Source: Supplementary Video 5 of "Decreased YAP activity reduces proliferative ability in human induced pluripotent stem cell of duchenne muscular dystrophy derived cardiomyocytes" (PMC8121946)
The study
The authors use heart muscle cells (cardiomyocytes) made from human induced pluripotent stem cells to study YAP activity, proliferation and actin in Duchenne muscular dystrophy (DMD). They compare cells from a healthy control, from a patient lacking DMD exons 48-54 (no dystrophin), and from the same patient line after CRISPR/Cas9 editing that restores a shortened dystrophin.

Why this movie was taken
It is one of three matching movies, one per line. By its order in the text it should be the unedited DMD patient line; no label in the frames confirms this. Red is LifeAct-TagRFP, which marks actin filaments. Cardiomyocytes were identified by a separate EGFP reporter under a troponin T construct, not shown here. Single panel, confocal imaging about 24 h after seeding on a glass-bottom dish, no drug stated. One time point per minute, from Z-stacks of 1 µm slices; the printed clock (h:min:s) runs from 0 to 31 min. Printed scale bar 10 µm.

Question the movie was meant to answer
How do actin filaments behave over time in this cell, especially at its edge, and how fast do they move?

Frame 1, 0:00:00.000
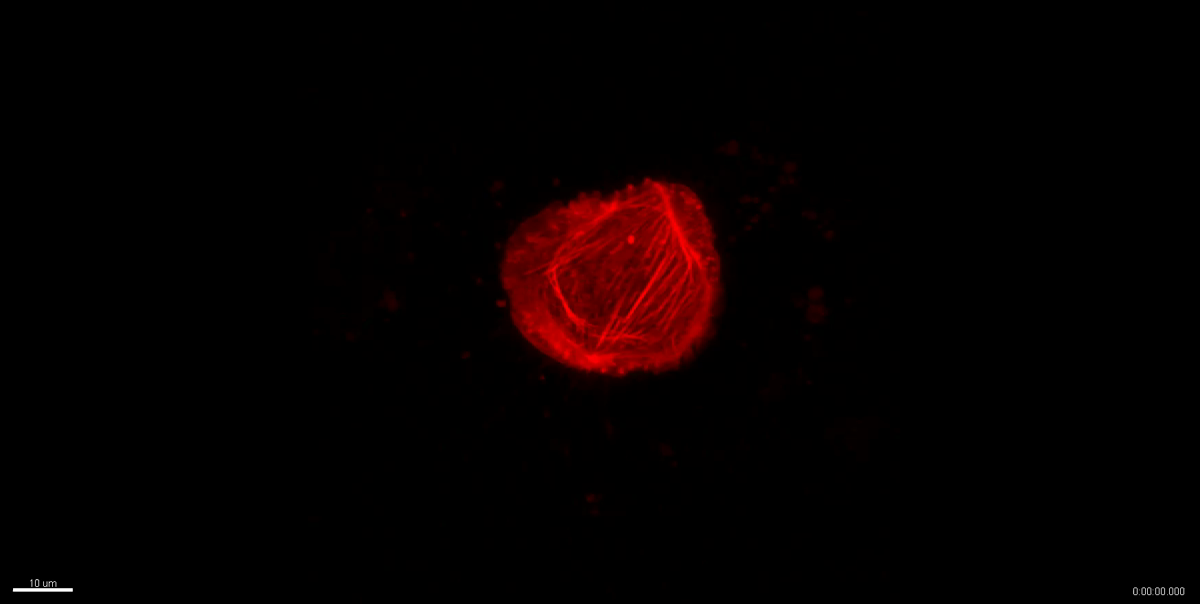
This cardiomyocyte has spread alone on the glass about a day after seeding, and LifeAct shows its actin sorted into two systems. Around the rim, a lamella several micrometres wide holds diffuse, dense actin and ends in small knobs, probably short protrusions or ruffles. Inside it, thick bundles form an angular frame, and straight parallel cables run obliquely across one half of the cell, which is roughly 35 µm wide. Such cables are usually contractile stress fibres anchored at integrin adhesions, and the frame's corners are likely where tension converges. No regular sarcomere striping is evident, so these look more like stress fibres than mature myofibrils, though LifeAct and this resolution could hide striping.

In spreading cells generally, actin polymerises at the edge, flows inward as myosin pulls, and is bundled into arcs and fibres. Dystrophin normally ties cortical actin through dystroglycan to laminin outside. If this is the unedited patient line, that link is missing, which could alter how force reaches the membrane and, through actin tension, how much YAP enters the nucleus. The movie tests how quickly edge and fibres rearrange; this single frame gives architecture, not speed or direction.

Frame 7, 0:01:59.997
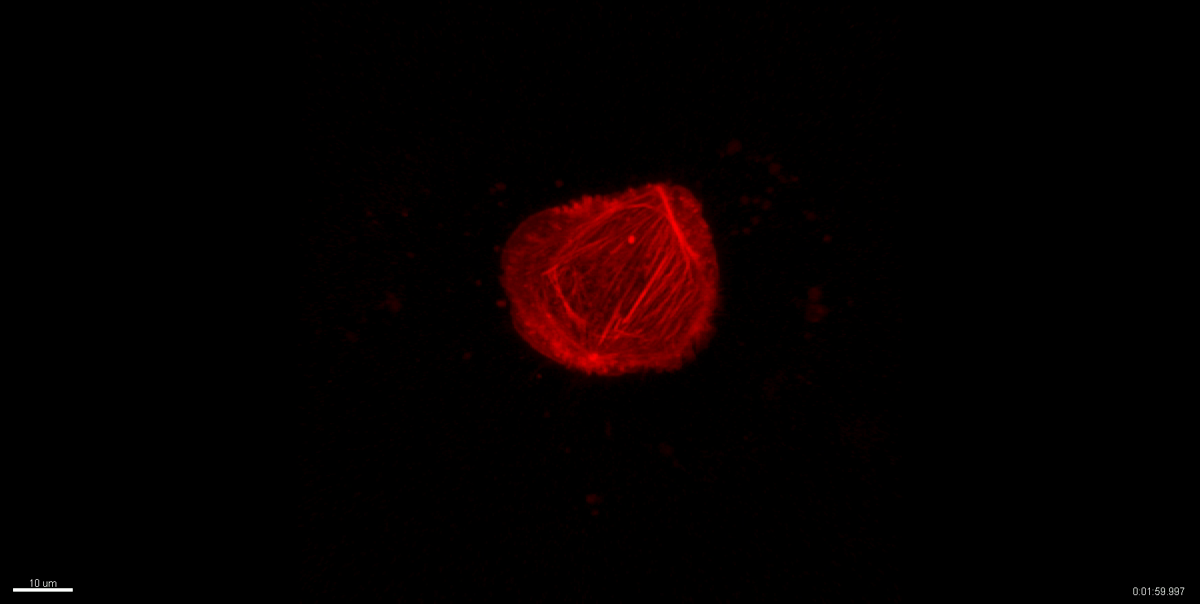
The cell is rebuilding its margin while its internal load-bearing actin stays almost put. Over two minutes the outline moves by less than about 1 µm, yet the rounded knobs along the upper rim, still there at one minute, have given way to a finer comb of short spikes. That suggests actin in these protrusions turns over within a minute or so, with new polymerisation roughly balanced by retraction or inward flow, so the edge remodels without net spreading. A small shift in focus could also sharpen the knobs into spikes.

The angular frame and oblique cables keep their positions to within about 0.2 µm, as expected of tensed bundles held by stable adhesions. Thin filaments fanning from the upper corner across the cell centre show more clearly, and the short crosswise strand near the cables' lower ends looks shorter and hooked; some local rearrangement is possible, but one time point cannot separate it from focus. Actin in the lamella creeps inward at only about 0.08 µm/min, too little to see between neighbouring frames.

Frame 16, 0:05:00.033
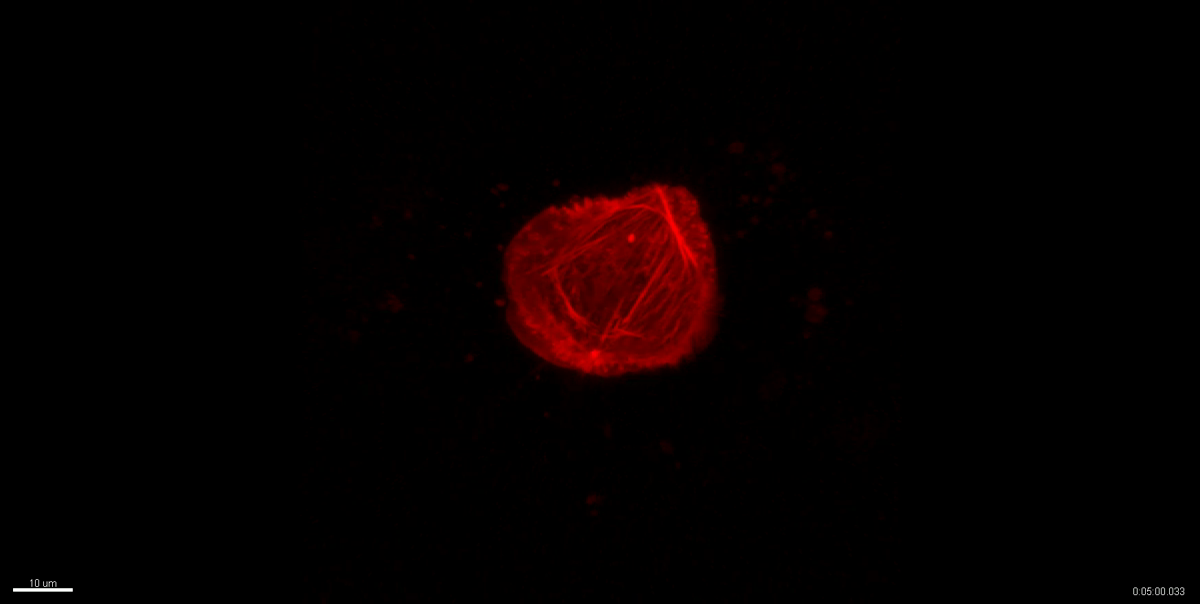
The cell has begun to remodel its inner actin, so the earlier picture of a fixed frame holds only in part. The thick bundle at the upper corner stays strong and its lower end splays into strands, while many thin filaments fanning from that corner and some oblique cables fade. LifeAct signal is therefore being lost selectively, which uniform bleaching would not explain. Probably some fibres are disassembling or merging while the most loaded bundle persists, though a focus drift, hinted at by the blurring right margin, could mimic part of this.

The crosswise strand near the cables' lower ends is now longer and bolder, so its earlier shortening was not a lasting loss. The left strut bows more smoothly and sits about 0.3 µm further inward, while the spot near the upper corner barely moves. Lamellar actin creeps inward around most of the cell at roughly 0.05–0.1 µm/min, which fits slow myosin-driven tightening, although myosin itself is not labelled. The upper rim keeps reshaping its spikes without net advance.

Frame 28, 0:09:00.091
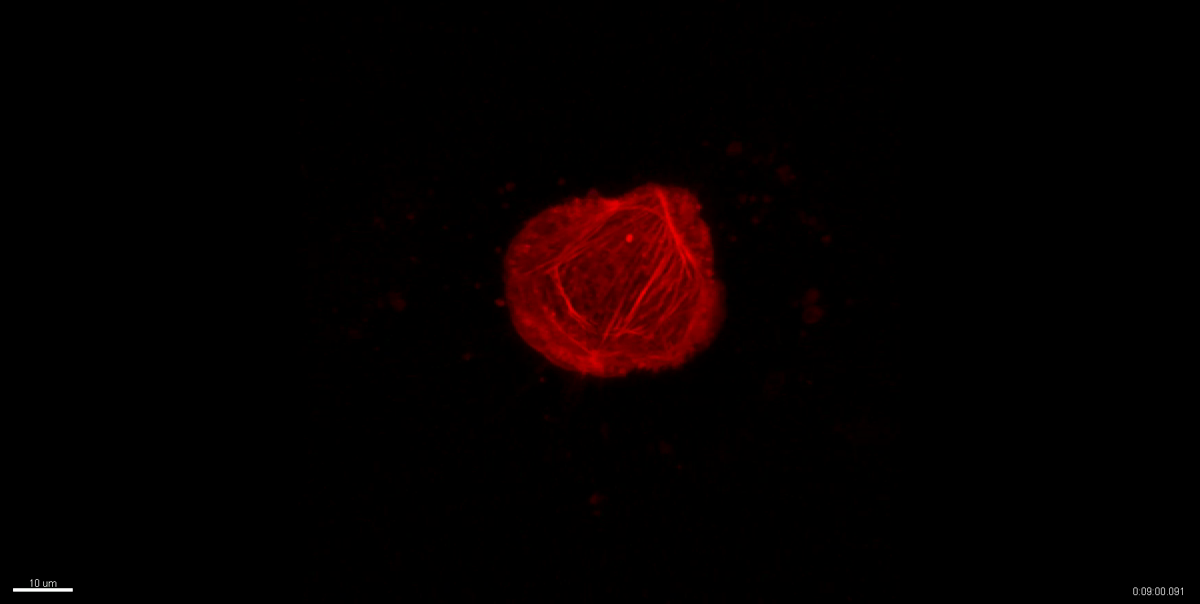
The cell is redistributing its contractile actin from one dominant bundle across several parallel cables. The thick bundle at the upper corner gradually thins, while the oblique cables and the filaments fanning from that corner strengthen over the same minutes. Actin or tension may be shared more evenly as strands splay from the bundle, although a slight focus change could contribute. Because the fan filaments return along much the same paths, my earlier suggestion that they were disassembling now looks weaker.

The frame's corners and left strut move by less than 0.2 µm, so its anchorage is probably holding, but two right-hand oblique cables each slide about 0.25 µm toward the cell centre, roughly 0.06 µm/min, as slow centripetal flow would carry them. The compact actin focus at the lower margin lasts until about eight minutes, then spreads into a diffuse patch by nine, perhaps as an adhesion-linked node loosens. At the edge, the comb of spikes becomes shorter and less distinct late in the interval, while the blurred right flank bulges outward by roughly 1 µm, local protrusion at most.

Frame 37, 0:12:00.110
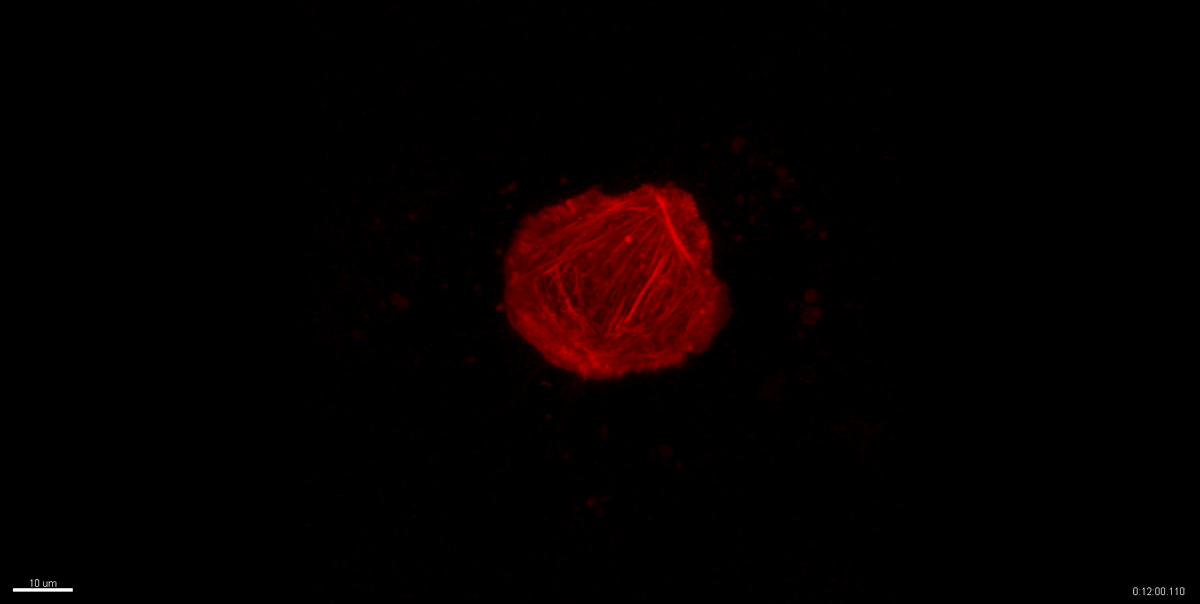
The cell is showing a finer web of actin around one side of its frame while pushing out a local lobe on the opposite flank. The left strut weakens between nine and twelve minutes but remains one continuous strand, forking only near its upper corner. The strands that make it look frayed lie 2–3 µm to either side and grow clearer from eleven to twelve minutes, as thin filaments also separate from the upper-left bundle. Load or crosslinking may be spreading into this web, but fine detail sharpens across the cell at twelve minutes, so a change of focal height could equally reveal filaments already present. The crosswise strand fades more gradually, whereas the central oblique cables persist and the upper-corner bundle looks straight and strong again by twelve minutes, so its earlier thinning was not a one-way loss.

The right flank extends about 1 µm into a blunt lobe, mostly in the last minute, probably by local actin polymerisation where resistance is low. The rest of the outline barely advances.

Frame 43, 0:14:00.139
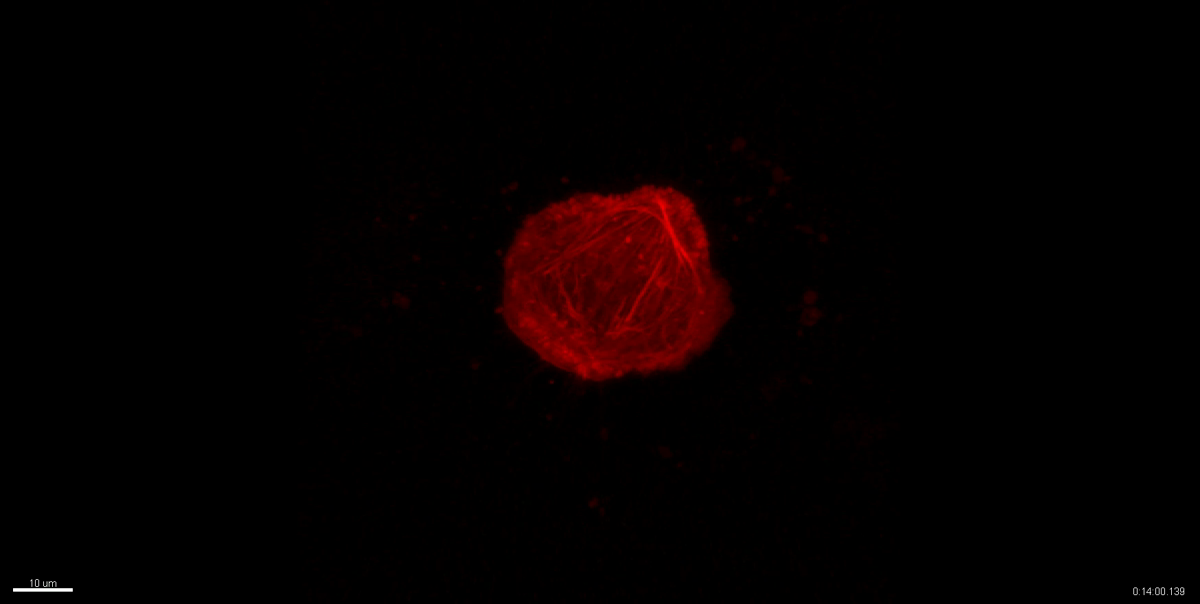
The cell is concentrating its strong actin into the upper-corner bundle again while thinning the network across its centre. The fan filaments and several oblique cables fade stepwise at thirteen and fourteen minutes, while the corner bundle stays prominent and its lower end opens into a clearer fork, one strand curving toward the base of the right-hand lobe. Load may be shifting onto this bundle as weaker fibres lose actin or tension. However, these fibres faded and returned along the same paths before, so permanent disassembly is not shown, and a focus change could contribute.

The left strut grows fainter as a single strand while the web beside it also dims, and the compact actin focus beneath the fan begins to fade.

At the edge, the lobe gains about 0.5 µm by thirteen minutes and then holds, and the notch below it smooths out by fourteen, probably through local filling-in. The margin alongside the corner bundle draws in by about 0.5–1 µm. Small actin spots become more distinct in the lower-left rim, perhaps ruffles or adhesion-linked clusters. Actin on the right side moves inward at about 0.1 µm/min, faster than over the previous few minutes.

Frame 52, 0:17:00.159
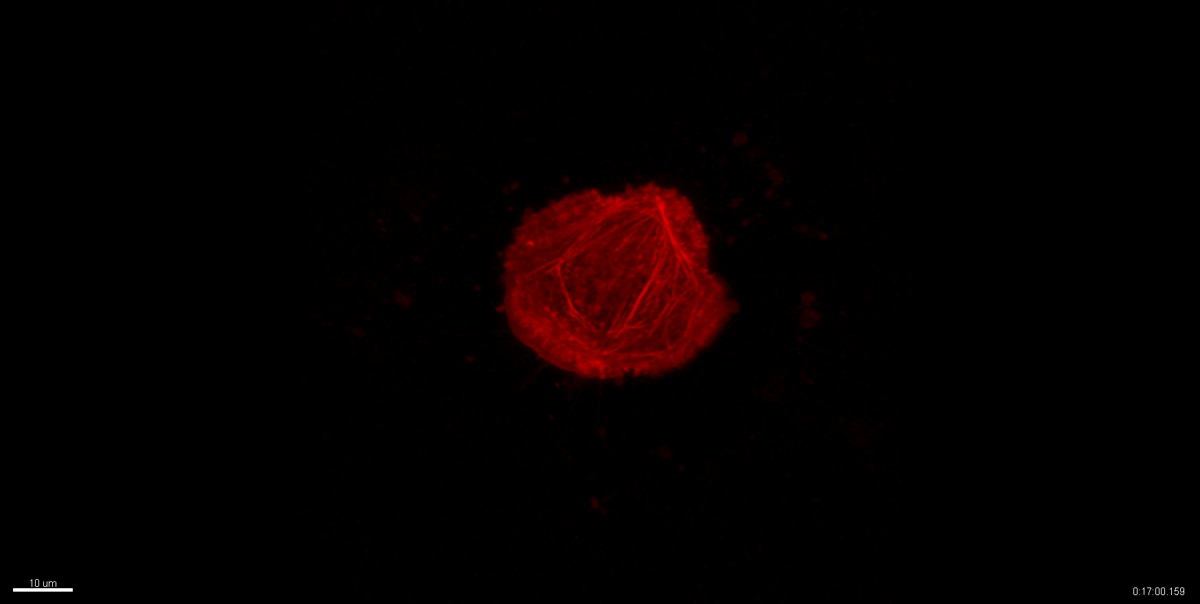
The cell shows its angular frame boldly again, with the web around the left strut gone. The strut, faint at fourteen minutes, regains contrast by fifteen and sixteen and again meets the upper-left bundle at a sharp corner. It slides about 0.25 µm inward in three minutes without jumping sideways, so the change is a strand brightening, not loose strands zipping together. Filament gain or tension could do this, but detail sharpens cell-wide, so focus may contribute.

The fan filaments and oblique cables strengthen again at sixteen and seventeen minutes as the corner bundle slims, another swing of signal between the two sets. Thin strands also link this bundle to the base of the right lobe, and a curved cable becomes clearer inside the lower rim, perhaps an arc gathered from lamellar actin. Lamellar actin moves inward at about 0.08 µm/min, enough to feed such an arc. The compact actin focus beneath the fan fades to a faint spot by sixteen minutes, perhaps disassembling.

The lobe becomes pointed and gains up to about 1 µm, mainly by sixteen minutes, then stalls. The lower edge grows more finely notched without net spreading.

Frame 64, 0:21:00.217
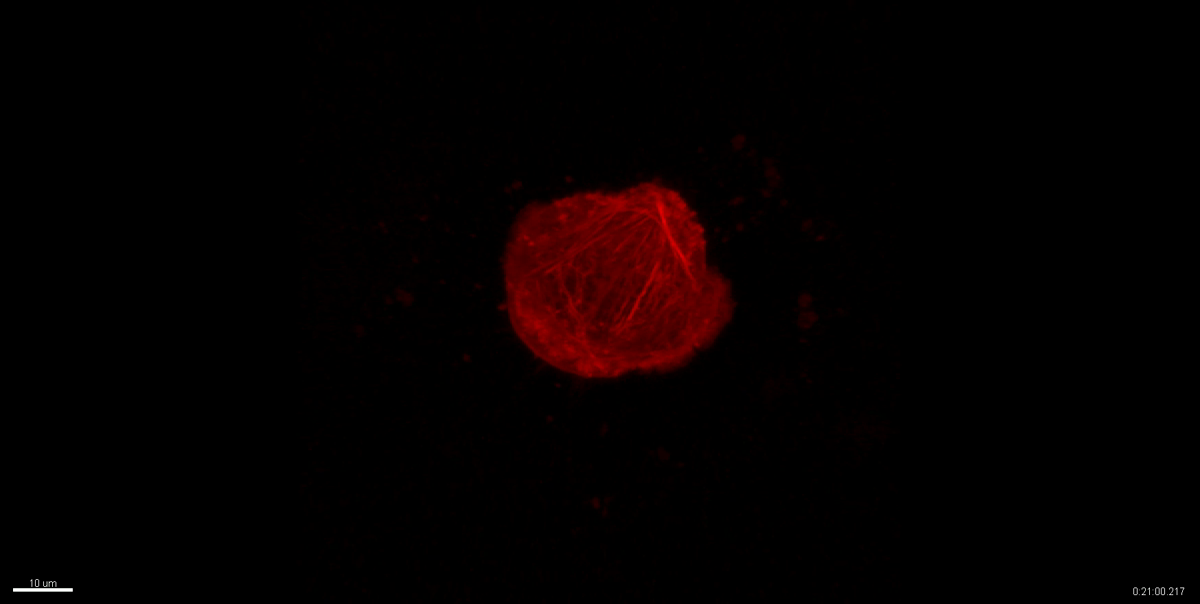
The cell is advancing a second stretch of its margin, the upper-left shoulder, while strong actin returns to the upper-corner bundle. The shoulder pushes out about 1–1.5 µm, mostly between seventeen and nineteen minutes, as a blurred, poorly structured front, probably new actin polymerisation like that in the right lobe.

The left strut stays one strand but weakens from nineteen to twenty-one minutes while a thin web reappears beside it. The crosswise strand, the links to the right lobe's base and the arc inside the lower rim fade too, mostly by twenty minutes. Meanwhile the corner bundle loses its fork and becomes straight and thick, while the central cables persist but slim. This repeats the pattern of minutes twelve to fourteen. Load may shift back and forth between fibre sets on largely fixed anchors, but bundles at different heights passing through focus could give the same alternation.

The right lobe's point rounds off and withdraws by roughly 0.5 µm at most, and the lower notches smooth over. The frame's actin keeps creeping inward at about 0.05 µm/min.

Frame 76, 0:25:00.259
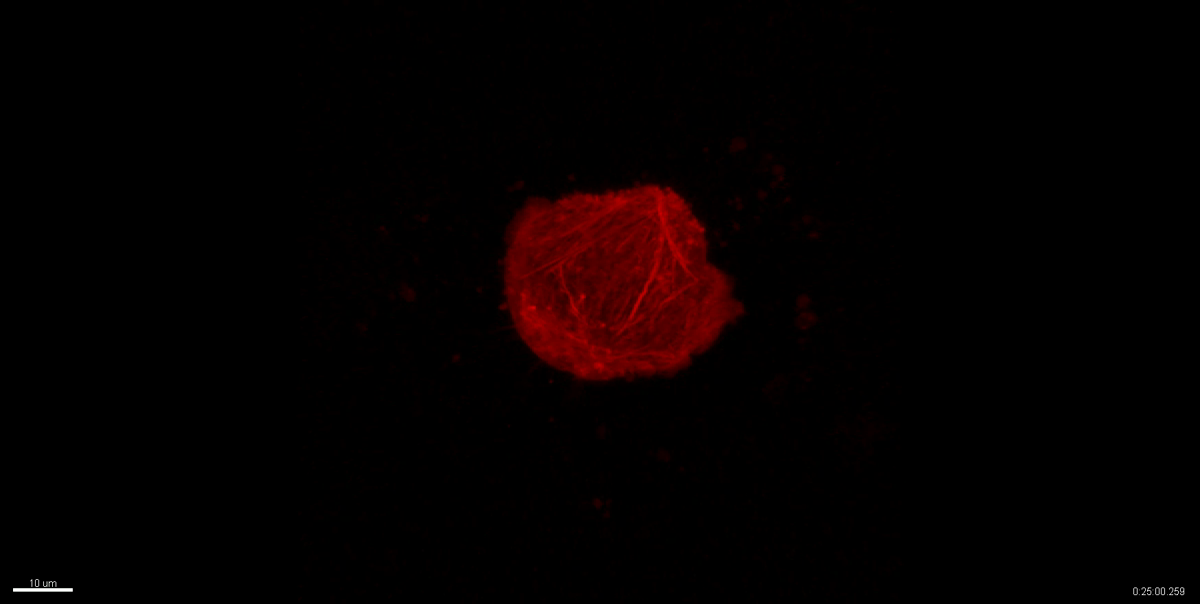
The cell is drawing its right-hand cables inward and pushing its right lobe out at the same time. The right-hand oblique cable slides about 0.7 µm toward the cell centre in four minutes, close to 0.17 µm/min, and grows bolder as it goes, linking the corner bundle's lower end with the lower cell centre. In other cells, arcs fuse during such centripetal flow into thicker contractile bundles (PMC4714978), and this cable may be doing likewise.

The left strut's web disappears by twenty-two minutes, leaving one thin strand hooked at its lower end. The central cable gains a link to the upper corner by twenty-two minutes and is a continuous, gently curved cable at twenty-five, as the corner bundle slims. Neighbouring fibres may have joined end to end, though a focus change could reveal a link already there.

The right lobe advances about 1.5 µm to a point, mostly between twenty-three and twenty-four minutes. Its stall was only a pause. The cable at its base strengthens in the same minutes, so protrusion and inner bundling may be linked, although repeated focus shifts could pair them too. The upper-left shoulder gains about 0.5 µm more.

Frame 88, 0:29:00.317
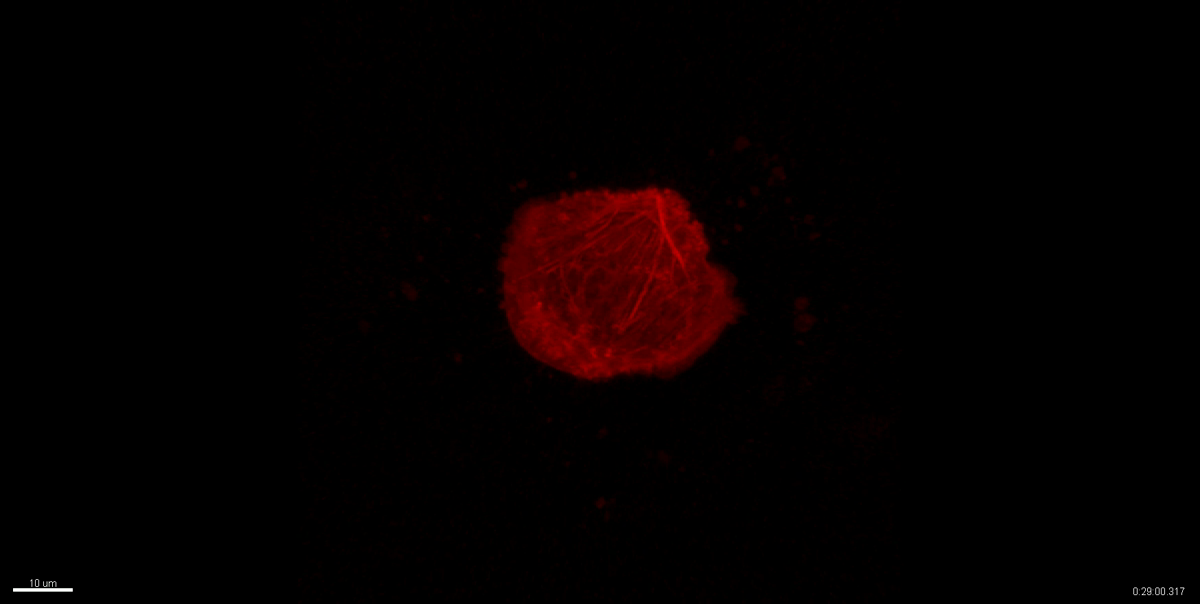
The cell is shifting its visible actin back to the upper-corner bundle while its left strut fades. The strut stays a single strand but loses roughly 40% of its contrast, and a faint web shows beside it by twenty-seven to twenty-nine minutes. The fan filaments fade mainly in the last minute, when the corner bundle, weakest at twenty-six, thickens and forks at its lower end. The lower part of the central cable thins slowly; its link to the upper corner nearly vanishes at twenty-seven minutes and partly returns by twenty-nine.

Similar webs showed around twelve to fourteen and twenty to twenty-one minutes, roughly eight minutes apart. Slow cycles of myosin tension could do this, but the total LifeAct signal of the cell rises and falls at the same pace, and the strut's inward slide does not swing with it. Recurrent focus drift between bundles at different heights is therefore at least as likely.

The cable at the right lobe's base weakens after twenty-six minutes while the lobe keeps its point and reach. A link between that cable and protrusion therefore looks weaker, at least for holding the lobe out. Elsewhere the edge reshapes its spikes, while lower-left lamellar actin creeps inward at about 0.1 µm/min.

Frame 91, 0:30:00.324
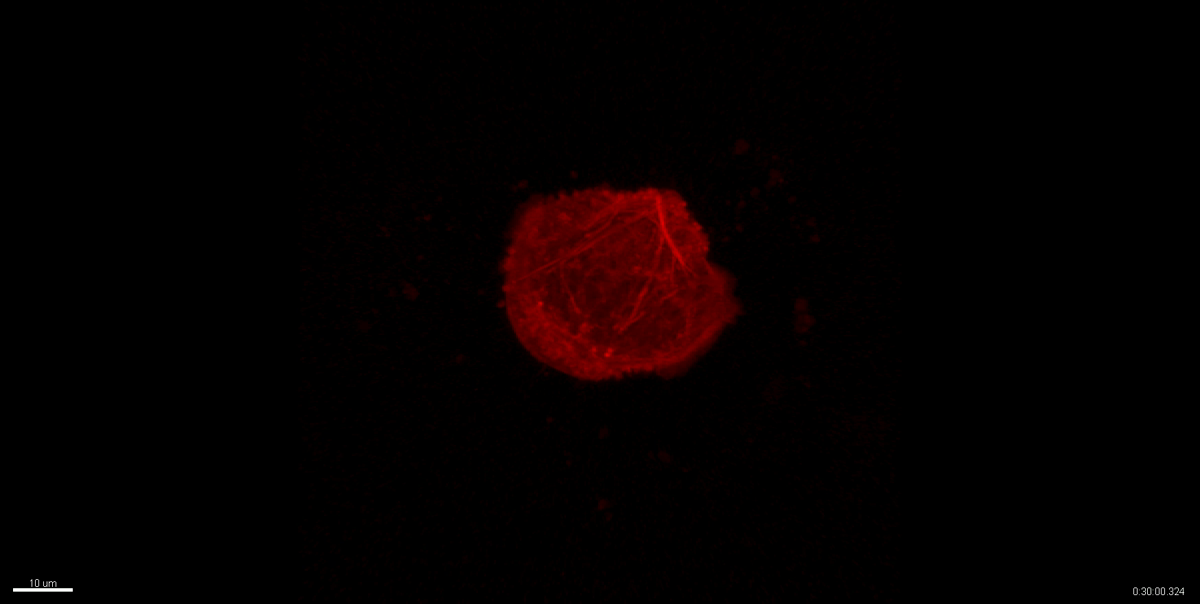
The cell shows its angular frame more plainly within a single minute, while its fan filaments lose actin signal. The web beside the left strut disappears, leaving the same thin strand, hooked at its lower end and slightly clearer. The cable from the upper corner to the left margin becomes longer and clearer, and an arc strengthens inside the lower rim. Myosin and crosslinking may be gathering loose strands onto the same anchors, but fine texture sharpens cell-wide in the same step and the same change came at fifteen and twenty-two minutes, so a focus shift explains this at least as well.

The central cable dims in its lower part but keeps its link to the upper corner, beside a short crosswise strand, so its anchorage at both ends may still hold.

An oblique strand is seen again near the right lobe's base without any advance; the tip draws back by only about 0.3 µm, giving no support to a link between that strand and protrusion. The lower edge becomes more finely notched, consistent with rapid local turnover.

